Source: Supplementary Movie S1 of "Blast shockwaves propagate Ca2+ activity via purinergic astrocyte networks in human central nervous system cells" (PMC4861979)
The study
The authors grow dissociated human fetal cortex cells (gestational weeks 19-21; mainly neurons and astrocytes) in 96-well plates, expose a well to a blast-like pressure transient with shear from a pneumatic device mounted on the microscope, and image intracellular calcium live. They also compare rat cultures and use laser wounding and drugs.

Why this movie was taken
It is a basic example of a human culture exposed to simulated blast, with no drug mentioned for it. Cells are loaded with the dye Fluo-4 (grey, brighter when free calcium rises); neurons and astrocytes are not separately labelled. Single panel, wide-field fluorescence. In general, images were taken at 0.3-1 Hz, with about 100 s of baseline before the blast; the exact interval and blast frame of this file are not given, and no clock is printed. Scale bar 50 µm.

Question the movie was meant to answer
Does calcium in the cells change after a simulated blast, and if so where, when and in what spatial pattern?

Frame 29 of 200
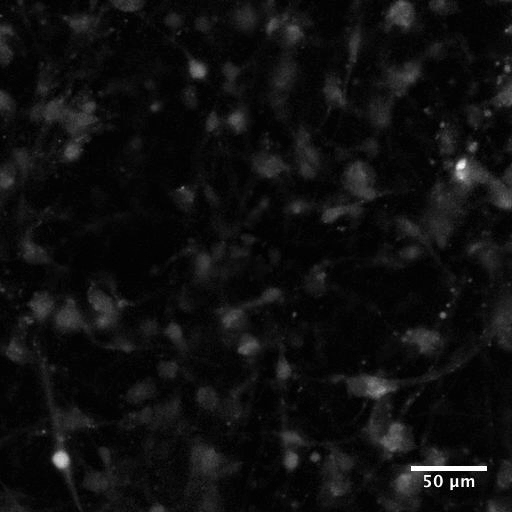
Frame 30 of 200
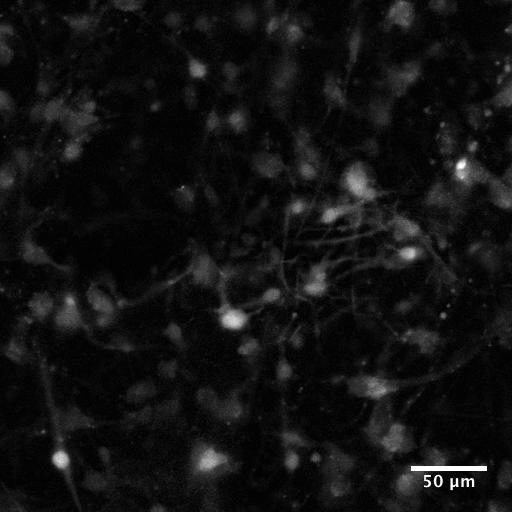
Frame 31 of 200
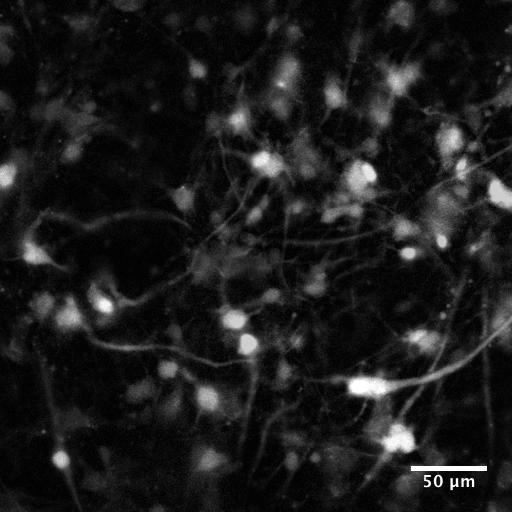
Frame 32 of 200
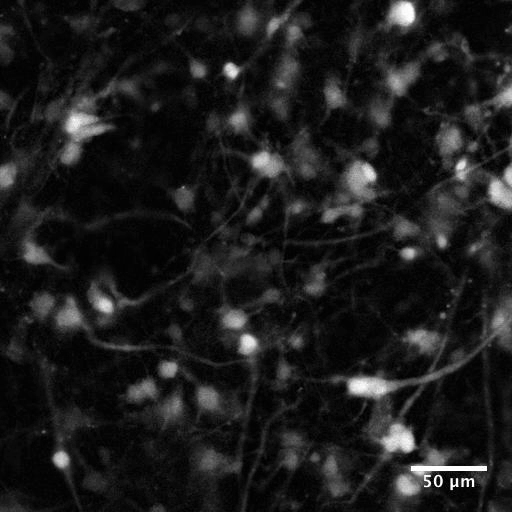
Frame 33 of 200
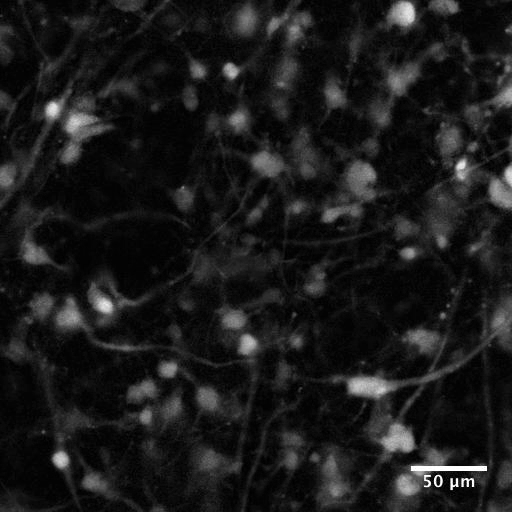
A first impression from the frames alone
One selective calcium wave spreads outward with nearly equal steps. Frames show: quiet through frame 29, a central group at 30, a surrounding ring at 31, the periphery at 32 and far margins at 33-34. The notes put the edge step at about 70 µm in each frame. Inference: equal steps fit a regenerative relay better than passive diffusion from one source, which should slow with distance. Gap junctions, released ATP and synapses remain unseparated, and graded delays after a shared shear stimulus are possible. Few time points and the limited field make this provisional.

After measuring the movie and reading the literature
Outward calcium wave is real; equal steps unproven
After a simulated blast, a calcium rise sweeps outward through this one human brain-cell culture, as its authors already show, but frames stitched from four tiles every 3 seconds cannot tell a constant-speed relay from a slowing, diffusion-like spread.

What this movie cannot show comes first. It has no drug, cell label, sham or second human culture, so cause and pathway in this well are untested. The test the finding rests on, equal steps, came out against it.

What is seen is an outward order. The culture is quiet until frame 29, then calcium rises near the middle and spreads over about five frames. Of 119 responding spots, 118 start in frames 30 to 34. Among 117 used, the farther spot is later in 3961 of 4406 pairs with different onsets, and shuffled onsets never came close (0.76 against at most 0.42). Two of 23 first-frame spots lie over 100 µm from the centre, so a single start is only approximate.

The steps between median radii are 64, 54, 24 and 29 µm, on 23, 63, 20, 10 and 2 spots. The square field cuts off most of any ring beyond 200 µm, so late steps are biased, and bootstrap ranges are wide.

Each frame is also a 2x2 stitch taken at 0.33 Hz, and I see the overlap as a low-noise cross through the field centre. Sequential tiles are an inference from one camera. The wave itself is not a tiling effect, because the outward order holds inside all four tiles (rho 0.58 to 0.89). The upper-left quadrant lags in frame 30 (0 of 8 spots against 21 of 33), which may be tile timing or biology: equally sharp steps occur away from seams.

Fits of constant-speed against square-root spread do not decide. All 117 spots lean to square root by 2.0 log units; the 98 within 170 µm lean to constant speed by 2.45; without frame 34 they tie. Under assumed tile delays, square root wins in 13 of 24 tile orders. Absolute peak does not fall with distance, but relative peak does weakly. So neither relay nor diffusion is favoured. The average, 20-22 µm/s at 3 s per frame, is ordinary beside 22.6 and 9.3 µm/s in PMC5640625, though the Fig. 2 legend's 'first 5 seconds' conflicts with that frame rate.

The source paper describes this wave and plots these frames in Fig. 2. Its drug tests in other wells support purinergic signalling. The rat movie shows scattered foci and no significant outward order (p = 0.10). The wave is known; the equal-step argument should be dropped.

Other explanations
All probabilities are for the dominant cause of outward spread. 1) Diffusion from a local ATP source, not or only partly regenerative, about 0.35. For: sqrt slightly ahead on all spots; PMC5640625 argues for passive ATP diffusion in the distal zone. Against: linear ahead within 170 µm; absolute peak does not fall with radius (rho 0.00), though dF/F does weakly (rho -0.23, p = 0.01). 2) Regenerative relay, or a gap-junction/ATP mixture, at near-constant speed, about 0.5 (relay alone about 0.3). For: linear ahead within 170 µm, flat absolute peak. Against: sqrt ahead on all spots, unequal steps. Gap junctions were not tested in this movie. 3) Graded delays after a shared shear stimulus, no cell-to-cell signal, about 0.1. For: 2 of 23 early spots are far from the centre. Against: PPADS effect, which does not test latency. Local shear unmeasured. 4) Tile timing alone, about 0.02. For: frames are 2x2 stitches, overlap seen as a low-noise cross, upper-left lag. Against: outward order inside every tile. It can distort steps. Whether it caused the upper-left lag is unproven: equally sharp steps occur away from seams, and no tile order clearly improves the fit.

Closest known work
PMC4861979 (opened; source): the same wave, described and plotted; what it leaves out is a distance-onset analysis. PMC5640625 (opened by keyword passages; nearest outside paper): mechanically stimulated astrocyte waves, 22.6 µm/s near and 9.3 µm/s far, gap junctions then passive ATP diffusion; same class and similar average speed, different stimulus and preparation. PMC3387147 (opened by keyword passages; same group and device): shear-dependent calcium that reaches cells in sequence, two cells about 30 s apart; no radial speed law in the passages. Left as new: only the measurement that this movie cannot support equal steps, plus the tiling caveat; no new biology.

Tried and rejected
Motion, repeated frames, saturation (at most 113 saturated pixels, f31). Per-tile shift at blast: within about 0.4 px, no jump; focus was not measured directly. Seam steps as proof of tile delay: equal steps occur elsewhere. Recovering tile order: 24 orders, none clearly better than simultaneous tiles. A preference for sqrt spread: rejected because it reverses within 170 µm and vanishes without f34. Replication: no second human movie.

